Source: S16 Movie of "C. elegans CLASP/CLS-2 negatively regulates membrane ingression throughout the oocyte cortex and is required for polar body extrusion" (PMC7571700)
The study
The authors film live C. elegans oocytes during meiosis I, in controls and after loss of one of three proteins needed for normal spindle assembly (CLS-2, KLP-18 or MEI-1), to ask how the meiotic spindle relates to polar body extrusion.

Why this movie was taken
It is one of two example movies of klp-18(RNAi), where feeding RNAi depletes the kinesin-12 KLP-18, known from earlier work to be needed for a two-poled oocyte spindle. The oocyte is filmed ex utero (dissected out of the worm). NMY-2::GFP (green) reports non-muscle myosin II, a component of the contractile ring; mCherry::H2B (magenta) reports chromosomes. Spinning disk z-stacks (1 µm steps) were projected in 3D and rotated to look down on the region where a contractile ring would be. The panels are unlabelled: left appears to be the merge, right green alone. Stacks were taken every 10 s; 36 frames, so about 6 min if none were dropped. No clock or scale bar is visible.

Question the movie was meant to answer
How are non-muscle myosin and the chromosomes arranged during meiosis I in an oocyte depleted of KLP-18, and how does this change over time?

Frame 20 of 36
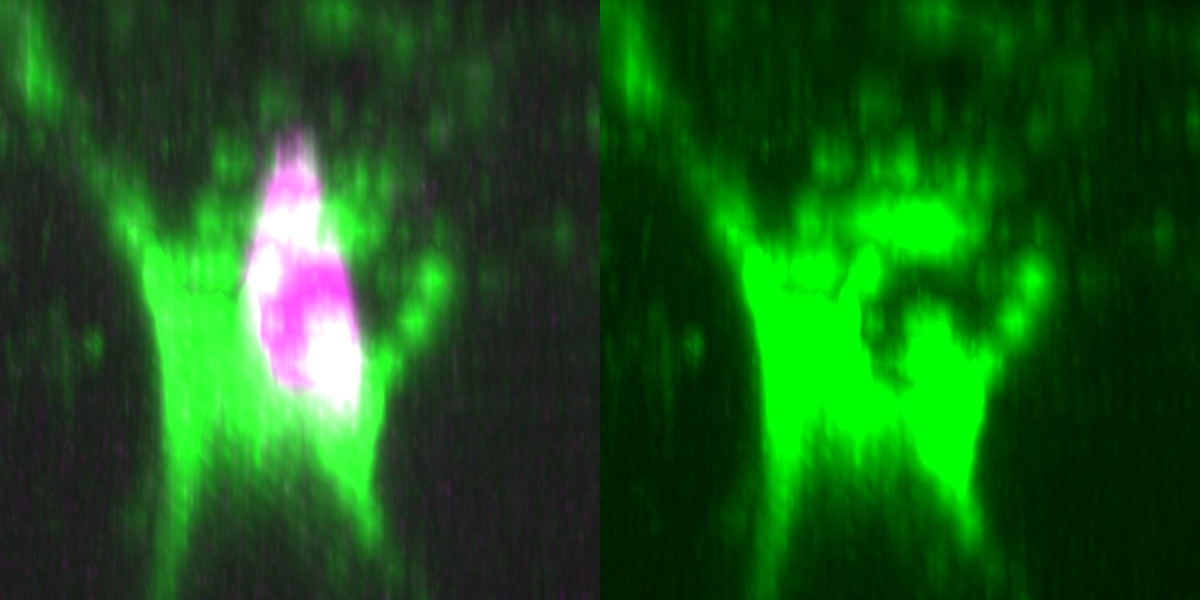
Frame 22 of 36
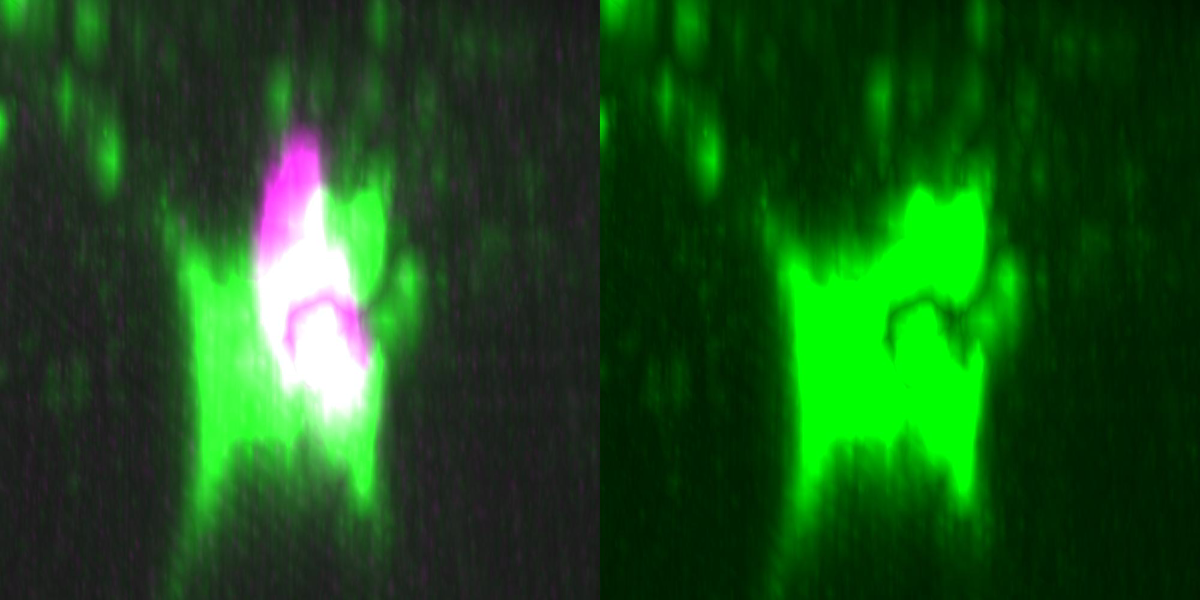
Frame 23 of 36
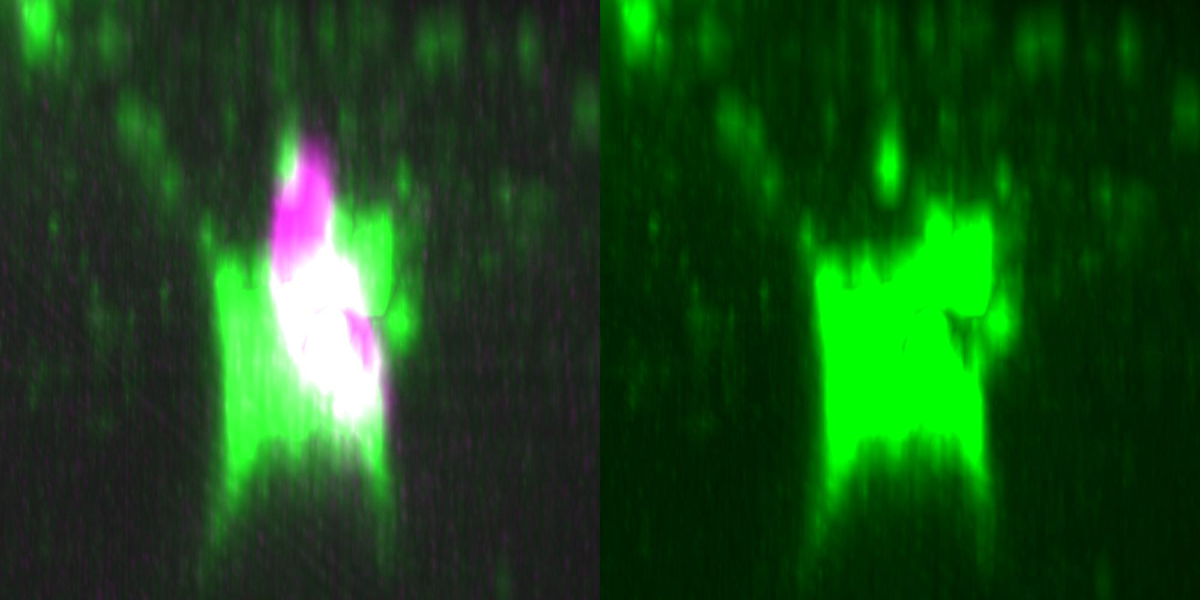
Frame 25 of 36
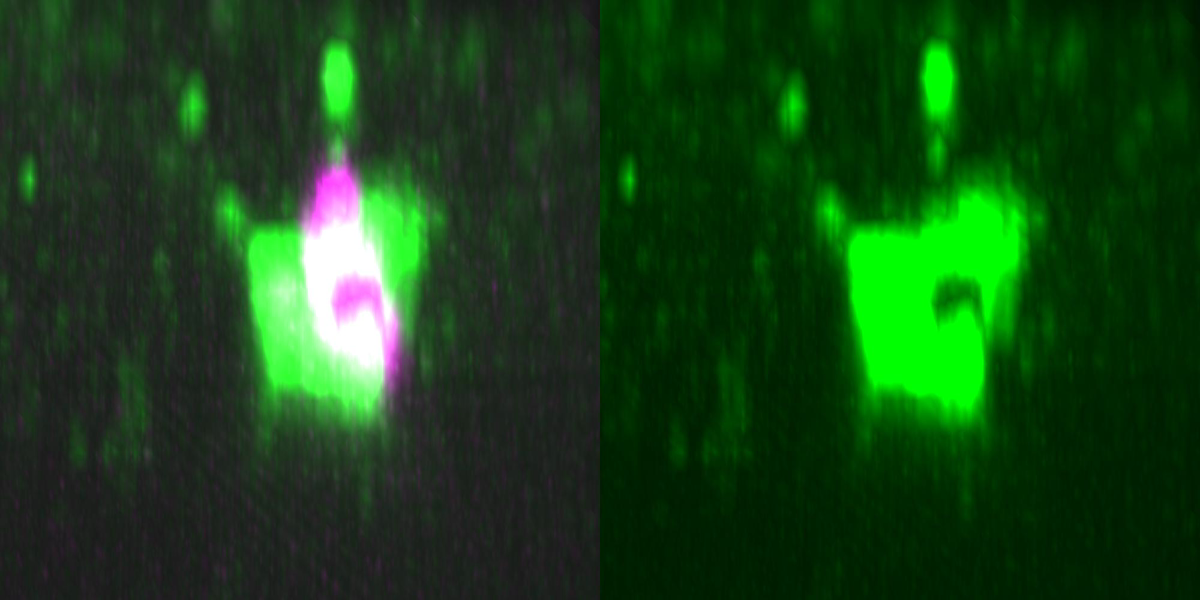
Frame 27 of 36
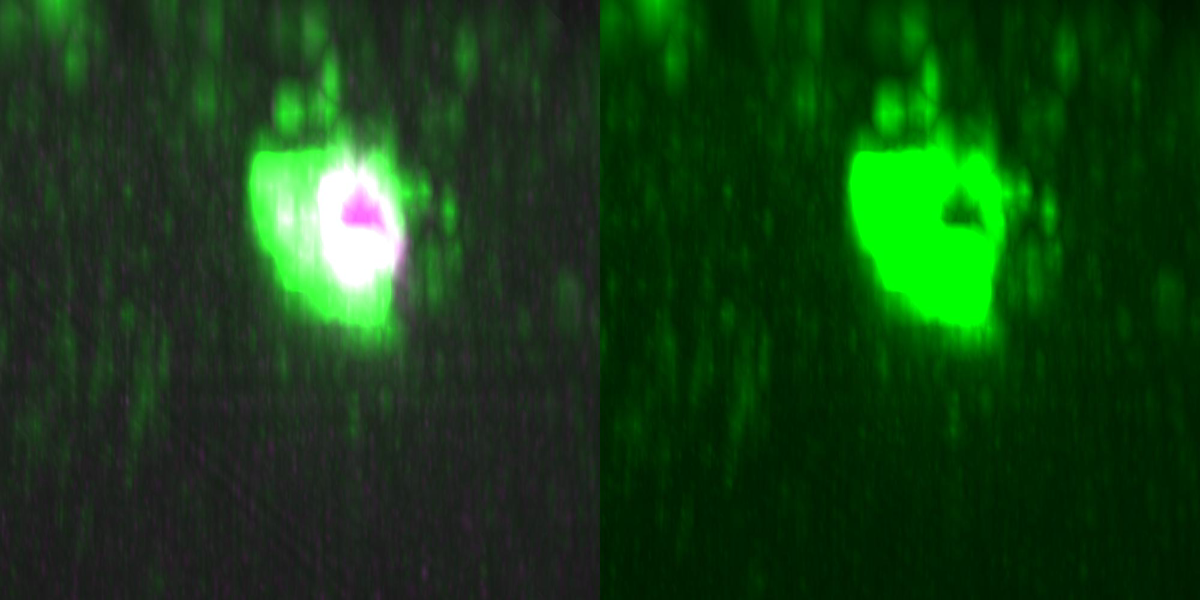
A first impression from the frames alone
The collar moves across the cortex toward standing beads just after its trailing tethers fade. Seen: through frames 22-24 the trailing edge of the sheet is nearly stationary while its two trailing legs shorten and fade. Both edges of the collar then travel toward the cap side from about frame 24 to 28 and largely stop. The two distal beads ahead of it barely move in frames 24-26, so the space between beads and collar closes. Inference: whole-oocyte drift alone would carry the beads along, so this weakens the drift reading in my notes 9 and 10. Loss of trailing tethers could leave unbalanced tension that pulls the collar toward the myosin-rich cortex. A roll of the curved surface in depth could also shift near and far structures by different amounts.

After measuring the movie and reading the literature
Myosin collar shifts late while nearby cortex stays
In one worm egg lacking the motor KLP-18, the closed myosin collar shifts abruptly for about 40 seconds late in the first meiotic division while cortical spots ahead of it stay put; relaxation of an inward membrane fold is the likeliest cause, but the cause is untested in this egg.

The cause was not tested: that needs unprojected stacks with a membrane marker, or cutting the legs. What follows establishes a movement in one oocyte and ranks explanations.

Late in meiosis I this KLP-18-depleted oocyte has drawn its myosin into a bright collar around the chromosomes, with two legs trailing away from the cap side. Between frames 24 and 28 both collar edges move 130-155 pixels and then nearly stop, so this is displacement rather than only shrinkage. Cap-side spots stay almost still over the same steps. The same measurement catches a real whole-field jump at frames 34-35. The evidence is firm for frames 24-26 and weaker for 26-28, and patches beside the collar add nothing. Whole-field drift is therefore unlikely.

Signal below the sheet falls from frame 20, 30-40 s before the main motion, but the sheet narrows at the same time. Order alone does not show that lost legs release tension. The leading chromosome tip stays while the rear end comes forward, so the collar slides over the chromosomes; local tilt may contribute.

The likeliest explanation is that an inward fold relaxes to the surface. In the one klp-18 membrane movie opened, chromosomes go in and then return about 85% of the way against a nearly fixed egg edge, while folds flatten. Fig 3F and S5 Fig agree. Applying this to the present oocyte is inference. The still chromosome tip is not what a simple return of everything predicts.

Of four other myosin movies, none gives a drift-controlled repeat. S15 and S12 shift upward near leg loss, but drift cannot be removed and S12 reverses. S11 moves with its surroundings. S17, a mei-1 oocyte, moved against my first reading: its bright core rises while lower legs fade, then falls as the upper tether fades. That direction suits tethers, though much of the rise is shared with the chromosomes and brightness may have redistributed. I raise the tether rival to about 0.2.

The source paper says klp-18 rings behave like controls. S9 Fig brackets the shift but skips it, and S13 Fig overlays times and cannot order them. No passage read describes the displacement, and seven searches found no report. What remains new is a measured local shift in one oocyte; its kind, furrow return at the end of extrusion, is already visible in the paper's images.

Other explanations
1. Unbalanced tension after leg loss (about 0.2). Tests needed: tension or laser cutting, and 3D tracking; neither can be run. For: legs fade first. S15 and S12 move upward near loss of lower legs. In S17 (mei-1) the bright core moves up, y 308 to 265 in frames 10-15, as lower-leg signal falls 76 to 55, then down to 330 by frame 17 as the upper tether falls 121 to 59, while H2B y is 337, 312, 319. This goes against my first view that S17 shows no shift. It is one oocyte of another genotype, much of the upward move is shared with H2B, and the core may simply be redistributed brightness. Against: narrowing coincides with leg fading, brightness is not tension, no attachment to beads is shown, S12 reverses (y 198 to 375, frames 22-27).
2. Local tilt of spindle and ring (about 0.2). For: H2B shortens with a still tip; collar axis tilts to about 36 degrees. Against: both collar edges travel similarly. May coexist with rebound.
3. Whole-field drift (below 0.05): fails the spot test with positive control.
4. Saturation or threshold effects: hide the interior, but several thresholds and a smoothed core agree.

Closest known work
Nearest: PMC7571700 (source, opened): furrow ingression and polar body extrusion in klp-18(RNAi), with return to the surface visible in S7 movie and S5 Fig. Left as new: the timed, drift-controlled local collar shift in one oocyte. PMC10569601 (opened at matching passages): the meiosis I ring is part of a larger contractile network; no collar translation in passages seen. PMC10709429 (opened at matching passages): blocked one-sided cortical flow gives asymmetric ring closure in embryos; shares uneven cortical mechanics, differs in cell type and has no tether loss in what I read. Seven searches found no report of this shift.

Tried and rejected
Rigid drift rejected. Whole-field masked correlation was weak (r down to 0.13; its 23 and 24 steps gave +25 and -8 at r below 0.2), so regional patches were used. Drift in S11, S12 and S15 could not be removed: patches disagree or r falls to about 0.1. S11's downward move coincides with +15, +55, +43 px in the lower field. My first S17 reading by eye (no shift) was withdrawn after measurement. Single-peak tracking in S7 was replaced by all chromosome signal. The H2B contour plot is illustrative only.

